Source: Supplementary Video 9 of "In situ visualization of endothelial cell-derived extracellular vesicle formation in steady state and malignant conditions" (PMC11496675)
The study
The authors use two-photon intravital microscopy through the skull bone (calvarium) of living, anaesthetised mice to follow endothelial cells, the cells lining blood vessels, in the bone marrow over hours, in healthy mice and in mice with blood cancer.

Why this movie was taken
It is an example of the 4D data (z stacks over time) acquired to assess cell division of endothelial cells. The mouse is a Flk1-GFP reporter; the paper discusses this movie with its steady-state experiments. Green = Flk1-GFP, marking endothelial cells; grey = bone (second harmonic signal). The file is a screen recording of an image viewer. The header gives 49 z planes, 76 time points and a full field of 2469 x 1513 µm. Sliders below the image set channel (c), depth (z) and time (bottom), and the view can be zoomed, so a change on screen may come from the operator moving plane, time or zoom. Methods give 5 µm z stacks and, for time-lapses generally, 2-3 min intervals over 2-4 h; this recording's exact interval is not stated. There is no scale bar or clock.

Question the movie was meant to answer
Is there any cell division among the Flk1-GFP+ endothelial cells over the recording?

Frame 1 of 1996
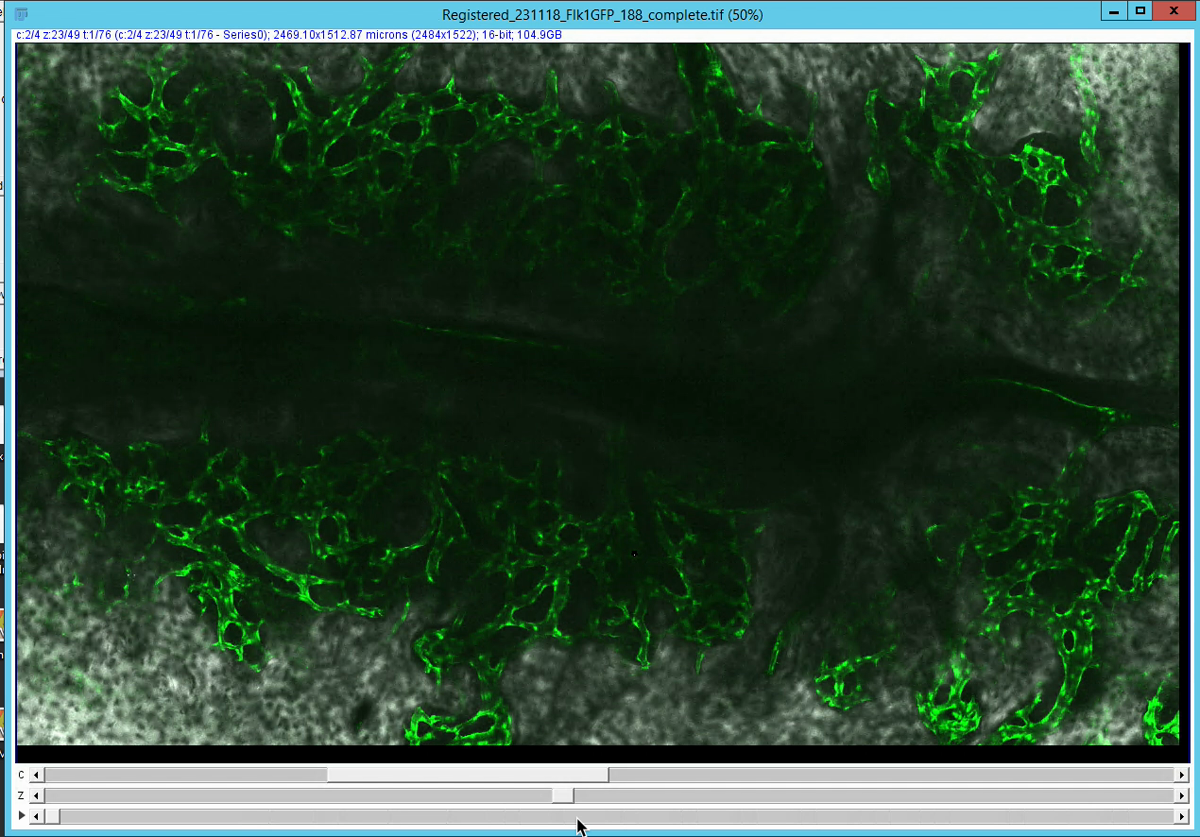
Endothelial cells are lining the sinusoids of the skull marrow, wide, thin-walled vessels that carry slow blood and let newly made blood cells into the circulation. Flk1 is VEGFR2, the VEGF receptor that supports endothelial survival and, when strongly stimulated, migration and division, so Flk1-GFP picks out the vessel walls as branching, looping tubes. The unlabelled islands inside the loops are probably packed with blood-forming cells, which carry no reporter here. Mineralised bone, seen by the second harmonic of its collagen, encloses the marrow, and its many small dark pits are probably osteocyte lacunae.

The network is dense and continuous in marrow on both sides of a nearly GFP-free band, perhaps a suture or a large midline vein, with a few thin labelled strands along it. Brighter patches along the walls are probably the thick, nucleus-containing parts of single cells. Vessels look dimmer toward the band, which may reflect depth or lower reporter level.

The experiment asks whether any of these cells divides at steady state. A dividing cell should round up, then split into two neighbouring daughters. This is the first of 76 time points, at one mid-stack plane, so it shows an intact network but cannot yet reveal division; in other adult tissues, endothelium is mostly quiescent.

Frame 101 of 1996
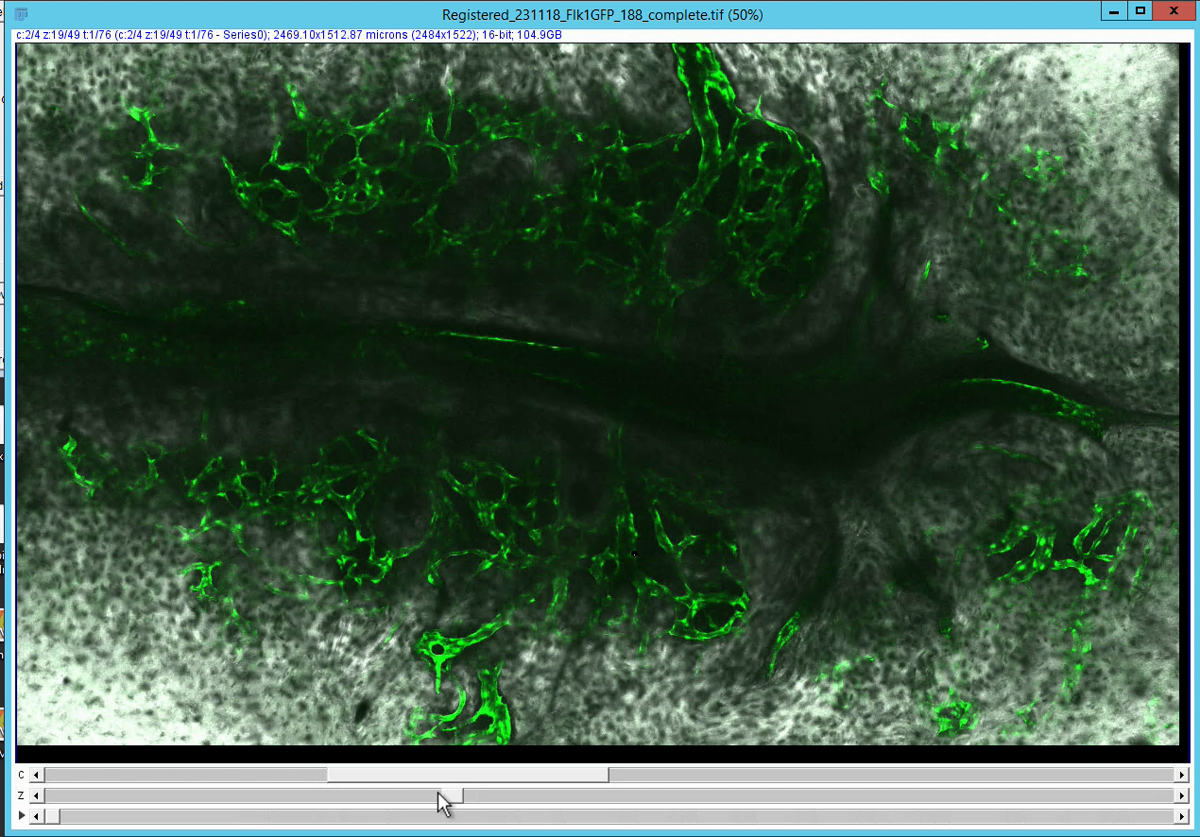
The endothelium has not changed: this is still the first time point, viewed four planes (about 20 µm) away, so vessels that seem to vanish or appear are entering or leaving the optical section. Bone with its lacuna-like pits now covers many vessels at the outer marrow margins, which fits a move toward the skull surface, where bone roofs the marrow cavities.

Nearer the midline band, Flk1-GFP walls that looked dim are now sharper, especially in the rounded marrow lobe beside a wide vessel whose two walls flank an unlabelled lumen, probably a collecting sinusoid or vein. This favours depth over lower reporter level as the reason for the earlier dimness; the skull probably curves, placing midline marrow higher. The labelled strands along the band are also clearer, with faint scattered signal beside them, but do not settle whether it is suture or vein.

No division can be judged from this, but it shows why a full z stack is needed: a cell leaving one plane is not a cell lost.

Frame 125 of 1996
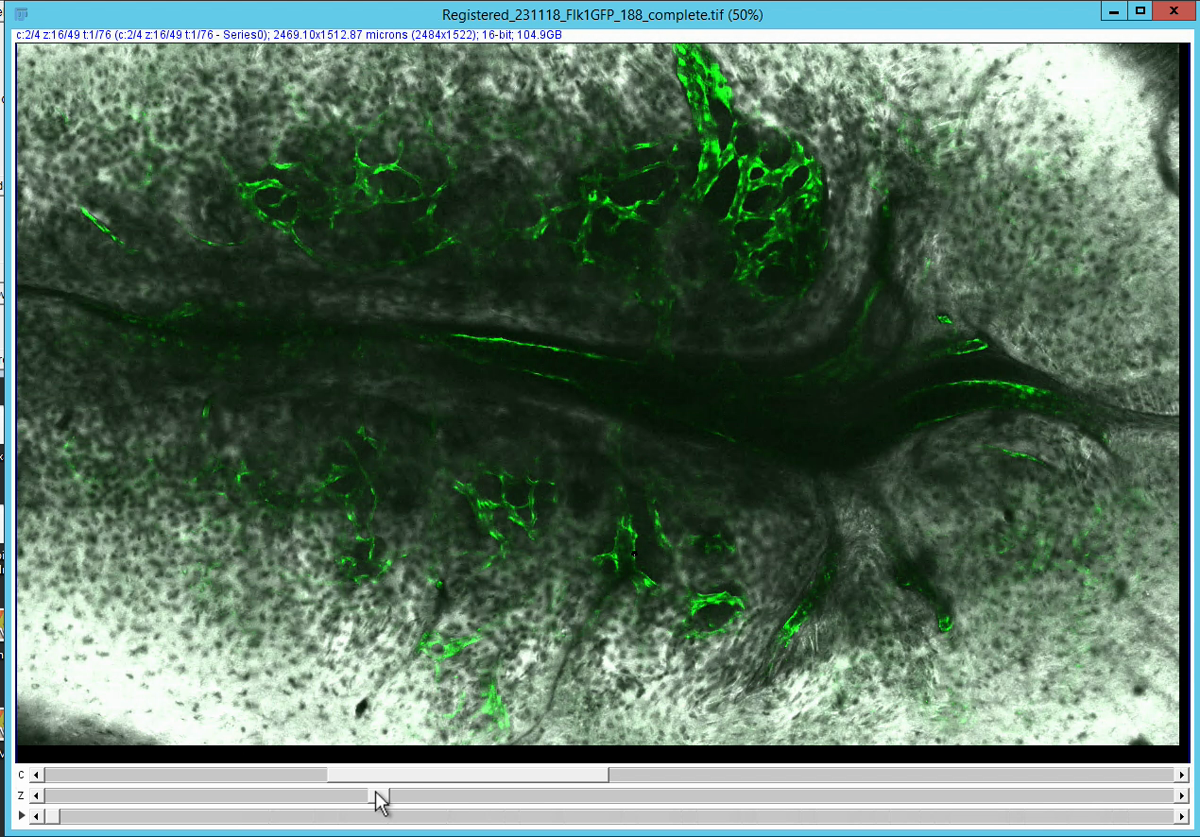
The endothelium is still at its first time point, so the thinning network is anatomy: three planes (about 15 µm) nearer the skull surface, bone closes over most sinusoids and only the tops of the tallest marrow cavities remain. The rounded lobe beside the wide vessel keeps its dense mesh of Flk1-GFP walls, whereas the opposite marrow breaks into isolated patches, suggesting cavity roofs at different heights.

Two far corners now darken beyond the bone, probably because the section has passed out through its outer surface there. This supports the earlier idea that the skull arches up toward the midline.

The midline band narrows to a dark seam at both ends, which favours a suture, although a vein could still lie within its wide part. Flk1-GFP strands line its edges, and a few labelled vessels occupy dark, bone-free channels nearby, probably routes for vessels through bone. Division remains untested.

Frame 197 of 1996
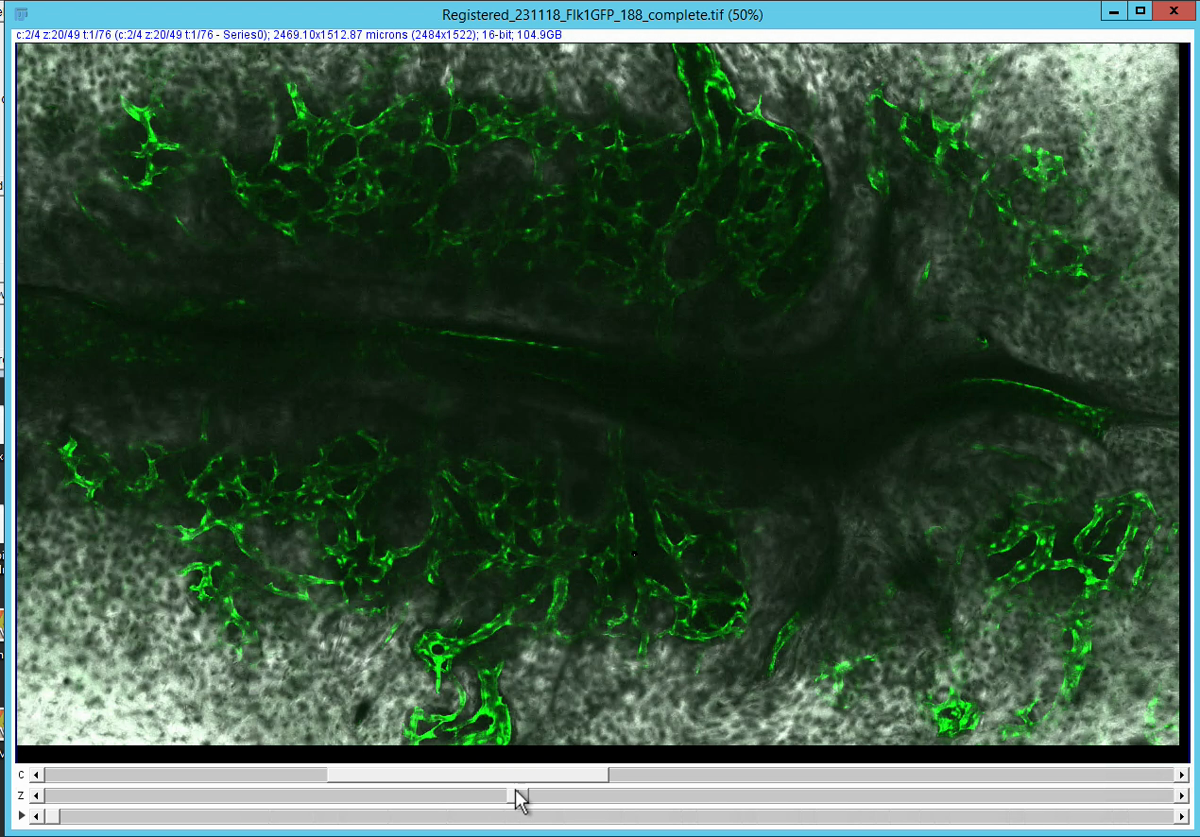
The endothelium is still at its first time point. The viewer moves two planes up and then down to plane 20, about 20 µm deeper than before, so the spreading network is anatomy rather than vessel growth. Returning through plane 16 restored the same vessel pattern, as expected of one fixed structure.

The isolated Flk1-GFP patches now join into a broad mesh on both sides of the midline. They were the upper arches of connected sinusoids whose cavities widen below a bony roof, which supports cavity roofs at different heights. More vessel clusters open beyond the main lobes, some in small pockets still surrounded by bone, which may be separate cavities or linked deeper down.

The midline strands do the opposite: they were clearest in the shallowest planes and only a few persist here. They probably belong to vessels of the upper suture or outer bone surface, separate from the sinusoids. Bead-like bright spots along the sinusoid walls are probably cell bodies, the features to follow for division once time advances.

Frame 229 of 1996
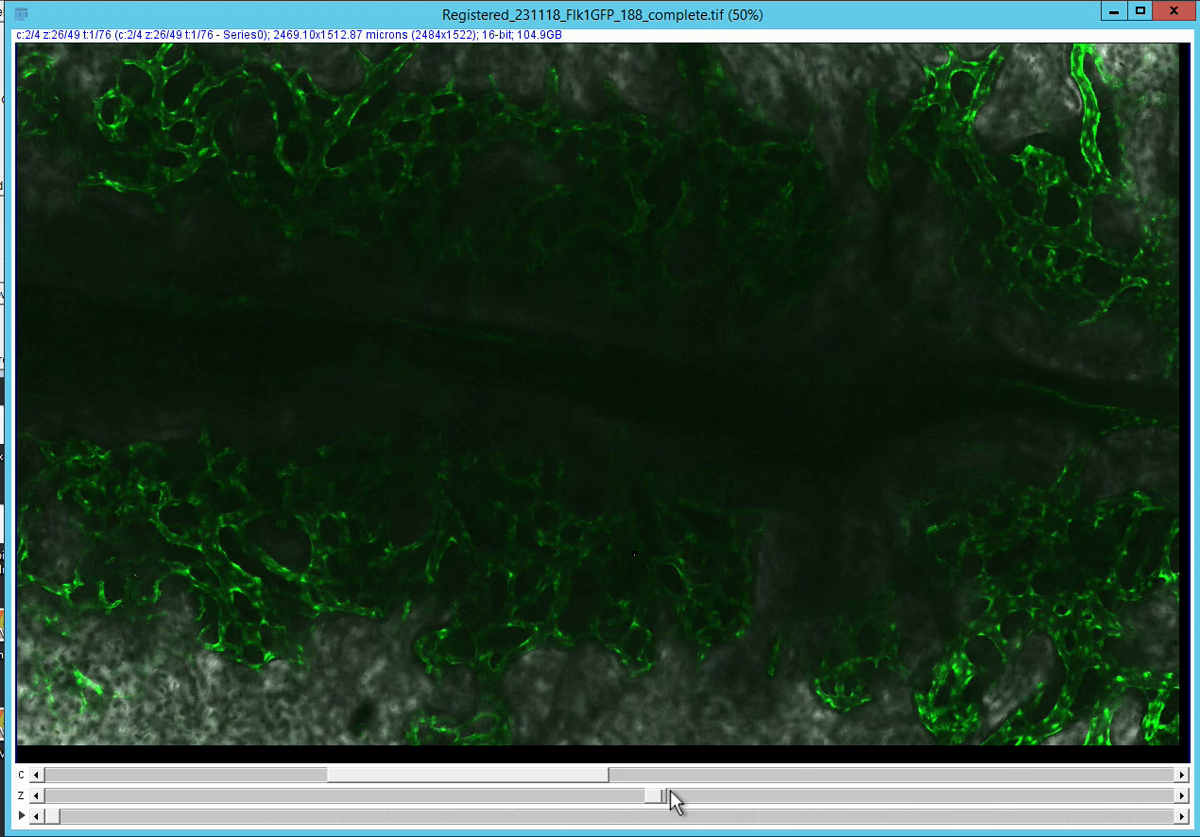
The endothelium is still at its first time point. The view goes about 30 µm deeper, to plane 26, so the extra vessels are deeper parts of the same sinusoid network, not new growth.

Several vessel clusters that looked like separate pockets now link up. On both sides of the midline, isolated Flk1-GFP patches beyond the main lobes join into meshes as bone gives way to marrow, so at least some were tall domes of shared cavities. A GFP-poor partition still separates the main lobes from these outer meshes, perhaps bone or a crossing suture. A fresh labelled patch within bone farther from the midline is probably the roof of another cavity.

The lobes near the midline dim while outer walls stay bright, as expected if the skull arches and midline marrow now lies under more scattering tissue. The wide vessel beside the rounded lobe has faded, so it runs mainly in upper marrow. Division remains untested.

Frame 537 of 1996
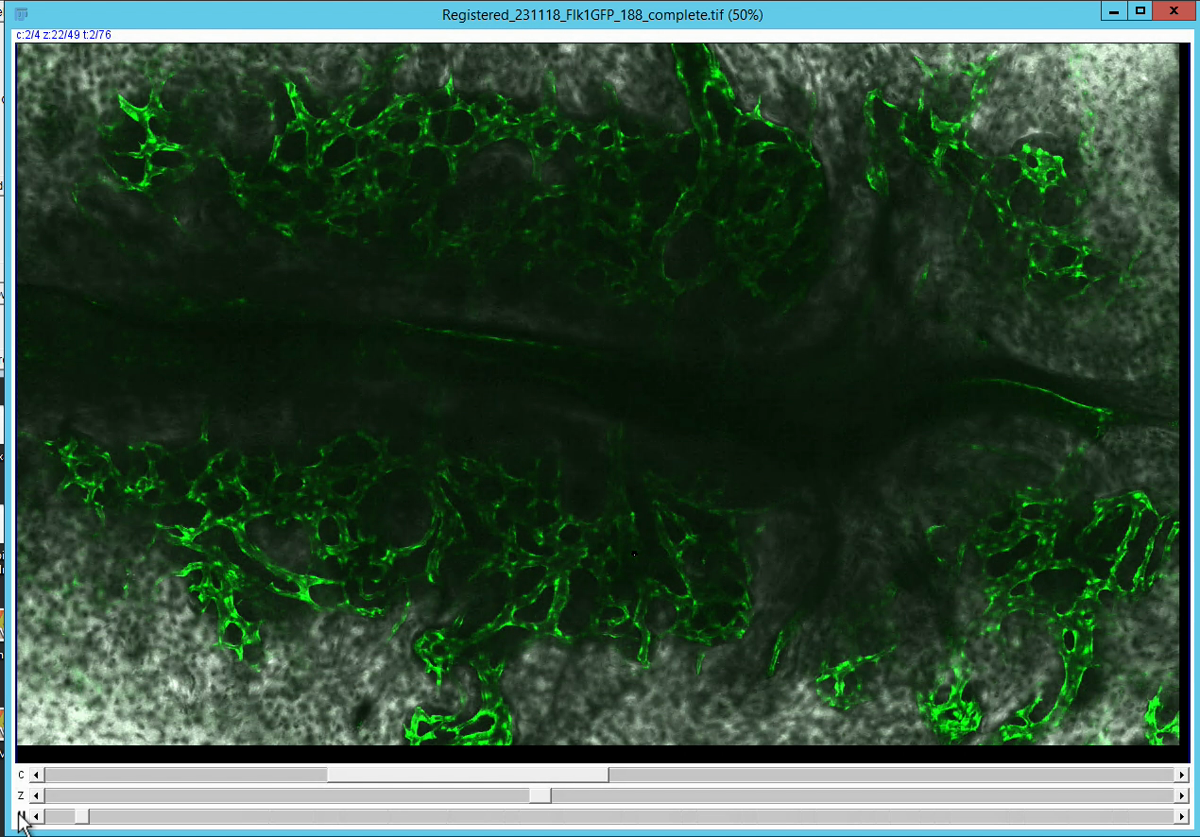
The endothelium has now been seen at two time points in one plane, and it holds still: from t1 to t2 at plane 22, the same Flk1-GFP branches, loops and bead-like bright spots stay in place, with no cell visibly rounding or splitting. If the usual 2-3 min interval applies, this step is too short to judge division, since mitosis in mammalian cells generally takes roughly 30-60 min. At that interval, 76 points would span about 2.5-4 h, long enough to catch cells entering mitosis.

Before time advanced, a dive to plane 38 nearly extinguished both vessels and bone, probably through scattering and absorption rather than an end to the vasculature, so divisions that deep could be missed. The last faint vessels there formed a mesh at an outer corner, beneath the isolated patch in bone that was already branching by plane 27. This supports that patch being a cavity roof, and fits marrow lying lower away from the midline.

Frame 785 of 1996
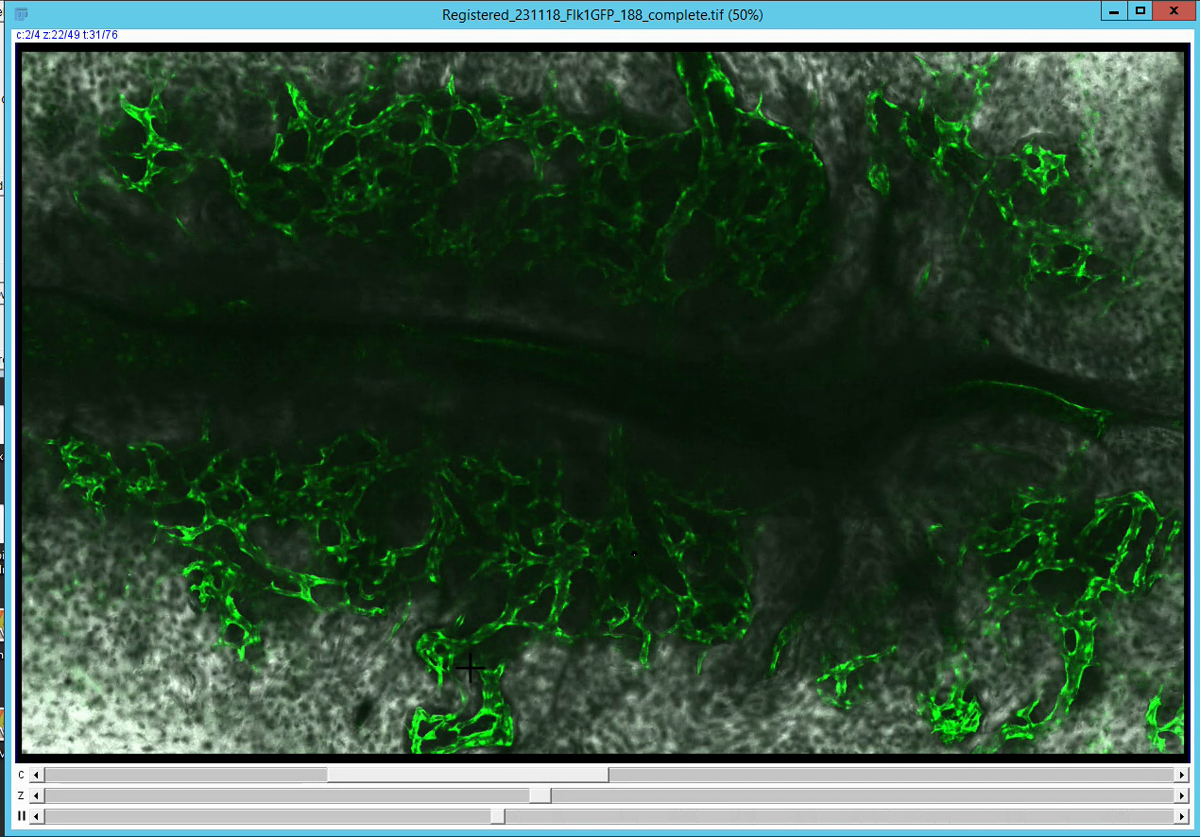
The sinusoidal endothelium is holding its architecture at steady state. From t2 to t31 in the same plane, Flk1-GFP walls keep their branches, loops and general calibre, with no visible sprouting, regression or collapse. At the usual 2-3 min interval this is roughly 1-1.5 h, long enough for a cell to round up and divide, yet I see no wall cell clearly doing so. About two thirds of the bead-like probable cell bodies are still within some 6 µm of where they began; the rest have shifted, dimmed or left the plane.

That fits a largely quiescent endothelium, but does not prove it. In this whole-field view a rounded cell would span only a few screen pixels, one plane samples a fraction of each vessel, and slow turnover would yield few divisions in an hour.

The thin midline strand fades while the sinusoids persist. Depth drift of the whole tissue does not explain this: the marrow still matches its original plane or one about 5 µm shallower, and at t1 the strand was brighter in shallower planes. The strand has also slid several micrometres toward the neighbouring marrow, so soft suture tissue probably moved on its own, though a change in the vessel cannot be excluded. Steady GFP says little about moment-to-moment Flk1 expression, because GFP usually outlasts such changes.

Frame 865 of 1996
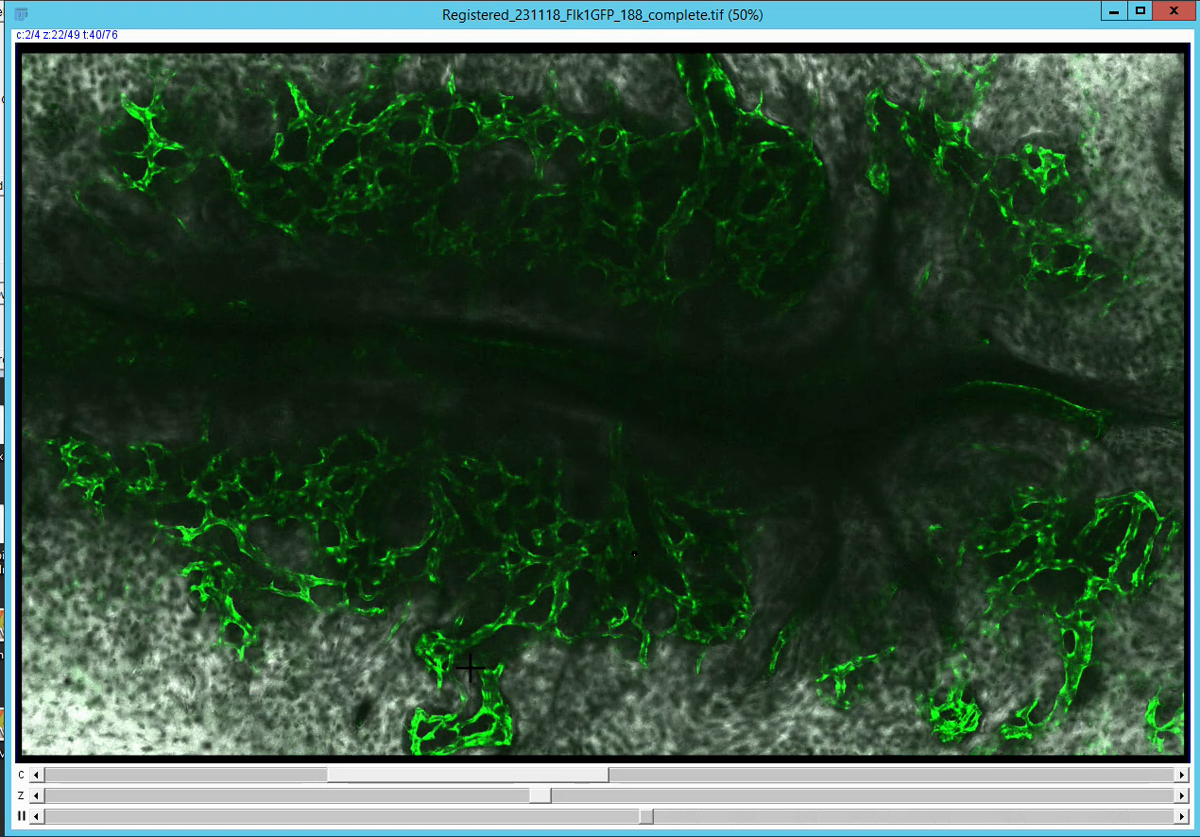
The sinusoidal endothelium stays stable from t31 to t40 in the same plane. Flk1-GFP branches, loops and the paired walls of the wider vessels keep their layout, and no cell can be seen rounding up or leaving two daughters. Nine steps would be about 18-27 min at the usual interval, perhaps too short for a whole mitosis, but the continuous run since t1 is now roughly 1.3-2 h. That strengthens the case that division is rare here, within the limits of one plane at this zoom.

The bone supplies a useful control. Its texture shifts slightly, and dark channels in the partition beside the midline become clearer, although mineralised matrix cannot remodel this fast. Bone and vessels together now match the t1 plane about 5 µm nearer the skull surface, so a small upward drift in depth is likely, and small brightness changes in single wall cells should not be read as cell behaviour.

The thin midline strand grows fainter still, although such a drift should have brightened it, because it was stronger in shallower planes at t1. The suture tissue carrying it has probably shifted separately from the marrow, or the vessel itself has changed; the strand farther along the band persists.

